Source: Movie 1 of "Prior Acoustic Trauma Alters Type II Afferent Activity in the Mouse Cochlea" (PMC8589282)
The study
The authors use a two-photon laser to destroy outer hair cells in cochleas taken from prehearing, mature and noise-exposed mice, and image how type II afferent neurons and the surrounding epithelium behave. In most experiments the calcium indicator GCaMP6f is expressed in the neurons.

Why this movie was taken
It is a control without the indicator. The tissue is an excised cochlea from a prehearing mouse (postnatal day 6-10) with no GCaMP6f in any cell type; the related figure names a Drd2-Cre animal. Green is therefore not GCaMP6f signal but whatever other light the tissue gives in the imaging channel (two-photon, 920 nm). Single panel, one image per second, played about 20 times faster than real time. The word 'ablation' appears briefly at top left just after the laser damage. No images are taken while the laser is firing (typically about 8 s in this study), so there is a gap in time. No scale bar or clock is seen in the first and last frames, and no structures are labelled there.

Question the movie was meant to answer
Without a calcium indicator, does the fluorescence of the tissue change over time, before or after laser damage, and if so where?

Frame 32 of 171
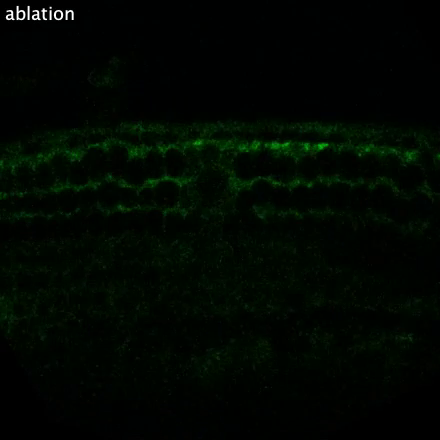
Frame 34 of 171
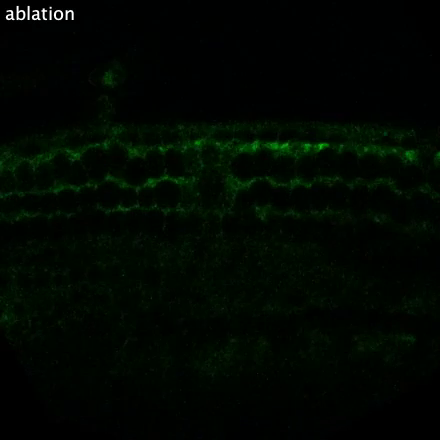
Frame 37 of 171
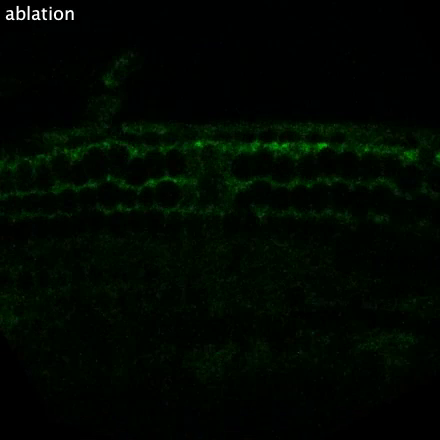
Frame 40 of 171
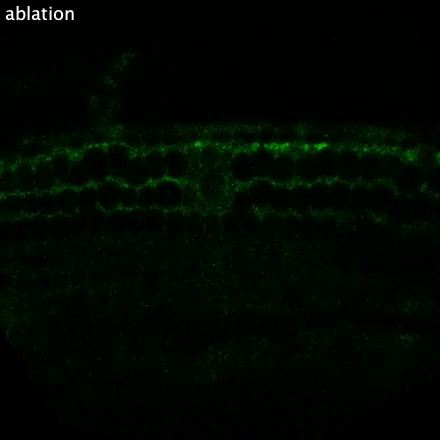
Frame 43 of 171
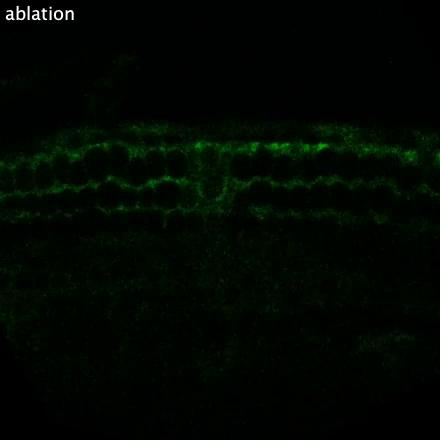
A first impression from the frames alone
Wound space closes as a cup whose rim brightens while it tightens. Seen: a dark space larger than a hair cell gains a U-shaped border by 43-45, becomes a V at 51 and a compact bright spot by 54-55, while neighbouring hair cells stay in place. Inference: brightening while the perimeter shrinks suggests that border material concentrates, as in a collapsing membrane or cytoplasm drawn in by Deiters' cells. A shrinking bubble or swollen cell could do the same. Closure over about 20 s seems fast for ordinary epithelial sealing.

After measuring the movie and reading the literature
Laser-made hole shrinks into a bright burn spot
In two of three movies of laser-damaged mouse cochleas, the dark hole left at the damage site shrinks over roughly half a minute and ends as a compact, lasting bright spot; what drives this was not tested.

No available test can say what drives this closure: nothing labels supporting cells, membrane or fluid, there is one focal plane, and no drug was used. What follows is a described shape change in 2 of 3 movies, one event in each.

In Movie 1 a dark space sits in the middle outer hair cell row when imaging restarts after the laser. Its border gathers into a U, then closes: 30 px wide at frame 38, 24 at 44-46, 19 at 50 and 1 at 55, while rim brightness roughly triples. Neighbouring tissue moves about 1 px at most and keeps its sharpness, and flank light falls as the wound brightens. Drift, global defocus and display gain therefore do not explain it. The spot outlasts the tissue-wide glow.

In Movie 3, an adult noise-exposed cochlea, a dark hole with a bright rim shrinks from 12.5 to 0.5 px radius and leaves a similar spot. Movie 2 goes against generality: its probable wound is bright from the start, has no hole, and narrows while fading.

The first reader's inference that border material concentrates is partly supported. Light in the plane increases over the closure as a whole (+55% in Movie 1's wound box). Only the late phase of Movie 3 keeps its light constant while the ring shrinks. Drawing in of Deiters' cell cytoplasm is untested.

I favour inward collapse of a laser-made space or burst cell, leaving its fluorescent border as the 'burn'. Closure accelerates in both movies and a squared-size law beats linear and exponential ones. A free power law fits Movie 1 better still, and purse-string tension would also accelerate, so a bubble is not shown. Movie 1's outline is open and elongated and Movie 3's rim is uneven. Movement of the wound alone through the plane remains possible.

The reader's 20 s is a lower bound: Figure 5 lists 59 pre-ablation frames for this field against 31 in the file, giving perhaps 23-46 s in view.

The source text as read does not mention the closure, and Figure 5 disregards the period just after ablation. Its ablation figures show the end product, sometimes with a dark centre. The nearest opened paper, PMC10899329, names the burn and measures outward waves. What remains new is the course of the hole-to-burn change. It is probably an ordinary laser-lesion event, of modest interest.

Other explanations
1. Supporting cells actively fill or squeeze the gap (about 13%). For: hole light ends above wound-bed level (36.1k against about 27.5k for 1234 px at 22.3), adjacent cells move slightly inward, and purse-string tension would also give accelerating closure. Neighbouring hair-cell profiles get slightly larger (463 to 503 px and 520 to 583 px, frames 33-56), which does not decide it. Against: movement is about 1 px; the end state is a persistent spot far brighter than its surroundings. Needed label and blocker: not available.
2. A tapering cavity moves through the focal plane (about 10%). For: single plane, early in-plane light gain. Against: flank sharpness does not fall in Movie 1. In Movie 3 flank sharpness drifts down about 4-12% by frame 223 (0.167 to 0.160; 0.170 to 0.150), so slight defocus is possible there. Local movement of the wound alone in depth cannot be tested.
3. NGAF fading or display scaling alone (about 2%). Against: flanks dim while the spot brightens and persists.

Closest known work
Nearest opened: PMC10899329 (same group, 2024, read in passages). Same: laser damage to one to three outer hair cells, the bright central 'burn', light without indicator. Differs: it measures waves spreading outward; the passages read do not describe the burn forming from a shrinking hole.
PMC8589282 (source, opened): same movies and lasting bright body; closure not described in what I read.
PMC5602105 (opened in passages): supporting cells reseal the surface after outer hair cell loss, fixed tissue 1.5 days after drug damage; different injury and time scale.
PMC7895973, PMC4197445 (abstracts only): membrane-hole repair in single cells; different scale.
That strong two-photon pulses make cavities and bright lesions is established knowledge, not checked in a paper here. Left as new: the course of the hole-to-burn change in 2 of 3 movies. All 10 searches were used.

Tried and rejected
- Conservation of border light from frame 32: rejected (+55%); flat only late in Movie 3.
- Neighbours pulled in: rejected as the main cause (about 1 px).
- Global defocus in Movie 1: rejected; not fully in Movie 3.
- 'Nearly perfect ring' in Movie 3 (my first wording): withdrawn; rim radius CV is 0.08-0.20.
- 'Wound not identifiable' in Movie 2 (my first wording): withdrawn; Figure 7A suggests its position, and it counts against generality.
- A unique bubble law: not established.
- Dark-area threshold as closure measure: confounded.
- Exact frame interval: could not be fixed.

